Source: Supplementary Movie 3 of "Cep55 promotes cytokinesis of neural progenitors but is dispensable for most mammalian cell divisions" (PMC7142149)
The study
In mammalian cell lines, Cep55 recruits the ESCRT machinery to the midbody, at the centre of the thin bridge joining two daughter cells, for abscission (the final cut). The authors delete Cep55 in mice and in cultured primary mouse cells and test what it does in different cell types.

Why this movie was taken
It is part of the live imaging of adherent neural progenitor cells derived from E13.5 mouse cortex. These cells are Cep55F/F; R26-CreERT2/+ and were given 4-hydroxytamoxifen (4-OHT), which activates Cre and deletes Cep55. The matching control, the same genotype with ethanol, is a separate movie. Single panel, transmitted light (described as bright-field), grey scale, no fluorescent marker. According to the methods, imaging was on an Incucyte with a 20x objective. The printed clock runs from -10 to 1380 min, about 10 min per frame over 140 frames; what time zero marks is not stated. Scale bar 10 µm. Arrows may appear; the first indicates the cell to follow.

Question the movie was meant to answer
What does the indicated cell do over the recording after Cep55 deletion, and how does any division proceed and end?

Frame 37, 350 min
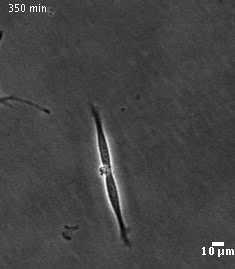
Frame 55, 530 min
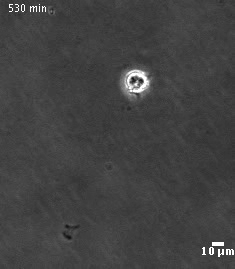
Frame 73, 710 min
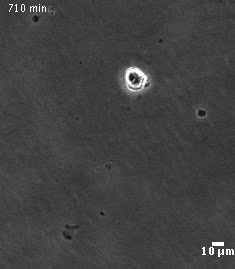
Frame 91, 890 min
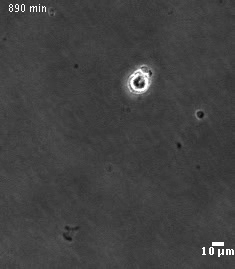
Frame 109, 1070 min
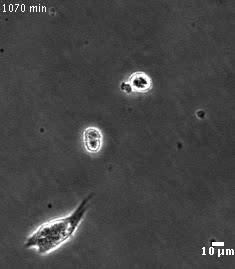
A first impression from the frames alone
Three necks drawn out of one continuous body without mitotic rounding; the first two fully reverse. Seen: an even column at 340 min becomes two bodies on a thin strand at 380 min. By notes 3 and 16 it refills, necks again, collapses to one round body, and about 14 h later necks a third time, uncut at the end. Established: cells with failed abscission can separate by traction (cytofission). Inference: the strand stays open to cytoplasm and refills, so this is repeated, reversible attempted cytofission by a binucleate cell, not one division bridge waiting to be cut. The unexplained part is reversibility: a strand about 95 µm long neither snaps nor seals. Either the strand lacks a severing trigger, or adhesion fails before tension breaks it.

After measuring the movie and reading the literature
Two-nucleus cell repeatedly pulls apart, then recombines
One mouse neural progenitor lacking Cep55 fails to divide, then pulls itself into two halves joined by a thin thread three times in 23 hours and comes back together after the first two, which looks like an already named behaviour (cytofission) that the paper's figure legend and its reviewer point out for this same cell.

The tests that would settle the mechanism, namely dye exchange between the halves and nuclear, membrane and midbody markers, do not exist for this unlabelled movie. What follows is one Cep55-deleted cell with three necks.

The arrowed progenitor rounds at 0 min, pinches into two balls at 20-30 min and is inside one outline by 40 min, so its division fails early. It stays compact for nearly five hours, spreads into a column at 330-340 min, and its ends then crawl apart. It necks at 360-380, 420-470 and 1350-1380 min. The spacing of the bright halos, 9-11 µm in the columns, falls to 4-6 µm in every neck, so all three are real. The first strand is about 95 µm long. Two of three necks reverse; the third is uncut at the end.

Three parts of the finding need correcting. The strand does not visibly refill: between 380 and 390 min the halves return over about 100 µm as two touching round balls and share an outline only at 400 min. Open cytoplasm is therefore inferred. Absence of rounding holds only for the period just before neck 1; neck 2 begins 20-30 min after those balls, and neck 3 follows about 13.5 hours of mostly rounded shape. And a bright line between two nuclear areas comes and goes during round phases, keeping alive bridge-linked sisters (about 25%).

Repeated traction-driven splitting of a binucleate cell remains the best explanation, about 65%. Both reversals end in round, poorly spread bodies, so lost grip before rupture is the simplest cause of return, but the order is not resolved at 10 min per frame. Shape alone is not specific: a neighbour and a round cell make a similar dumbbell, as do cells in the control movie.

A Chmp4B-depleted progenitor shows several broad necks that revert, without a long strand. Control progenitors separate, but in movies of 4-6 h.

The event is in the source paper. Fig. 5g prints this cell at 360, 390 and 1380 min and its legend says 'possibly by cytofission'; the movie's arrows mark the first two attempts; a reviewer named cytofission in this video and cited earlier work. A review summarises that work as midbody-free splitting of binucleate cells; the original could not be opened. What is left is the strand length, the quick recoil and the repeat count from a single cell, a descriptive detail of a known behaviour, so interest is low.

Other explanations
1. Persistent bridge between sisters that never fully merged, lying close and pulled apart three times. For: two balls at 390 min; lines between nuclei at 90-100 and 1030-1180 min; paper says some failed daughters stay connected up to 53 h. Against: even column at 330-340 min and shared outline at 400-410 min; no obvious knot on the strand, a weak negative because no known midbody was detected by the same measure. About 25%.
2. Two fully separate cells in contact. For: the shape is not specific; a neighbour's thin process meets a round cell at 1330-1340 min and makes a dumbbell, and other cells in Movie 2 form a strand at 260 min. Against: return over about 100 µm in 10 min or less needs a mechanical link (inference). About 5%.
3. Neck 3 only: a second mitosis. For: long round phase before it. Against: cell spreads with two nuclear areas from 1300 min and is a column at 1340 before necking; no clear metaphase, though phase contrast could miss one. About 10% for that neck.
4. Splice or tracking error. Against: debris clump, clock, no repeated frames. About 3%.

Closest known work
Nearest opened is the source itself, PMC7142149, which prints and names the event.
PMC9730121 (review, opened): says binucleated cells split by opposite migration in G1, no PLK1 or MKLP1 in the bridge, needing actin and myosin II. Same: behaviour. Differs: describes completed splitting in the passages read.
PMC5823655 (opened): tension ruptures bridges in fibroblasts after midbody loss; says fission of true binucleates is rare (2% of cells per cycle in the cited study). Differs: fibroblasts, mostly completed; septin-held membrane, which favours rival 1.
PMC3741384 (opened): doublets complete division after re-adhesion, uncoupled from M phase. Differs: completion, not reversal.
PMC6702736 (abstract only): cytofission after re-adhesion, some cells becoming binucleate.
PMC3740861 (Choudhary 2013, PMID 23878225): tried, not in the open collection, so whether it describes aborted or repeated attempts is unchecked.
Left as new: only numbers from one cell (three necks, two reversals, ~95 µm strand, recoil within 10 min).

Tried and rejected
Straight-axis width profile: failed on bent cells (frames 47-49) and gave zero thin length at 380 min where a strand is plain. Path-traced dark-core width: jumped to the halo in frames 37, 38, 40, 46 and called 35-37 µm of the column thin; replaced by halo spacing, which passes the column-versus-strand check. Midbody search: no obvious knot, but no positive control, so weak. Mask area as volume: rejected, halos dominate; its 214 µm axis at 370 min is an ellipse fit and overstates the 154 µm end-to-end span. Strand refilling as proof of open cytoplasm: rejected, frames show recoil to two balls. Eight literature searches returned no paper on repeated reversible cytofission; weak, since only titles and abstracts are matched. A first draft said no rounding preceded neck 2 and that ten searches were run; both were wrong and are corrected.

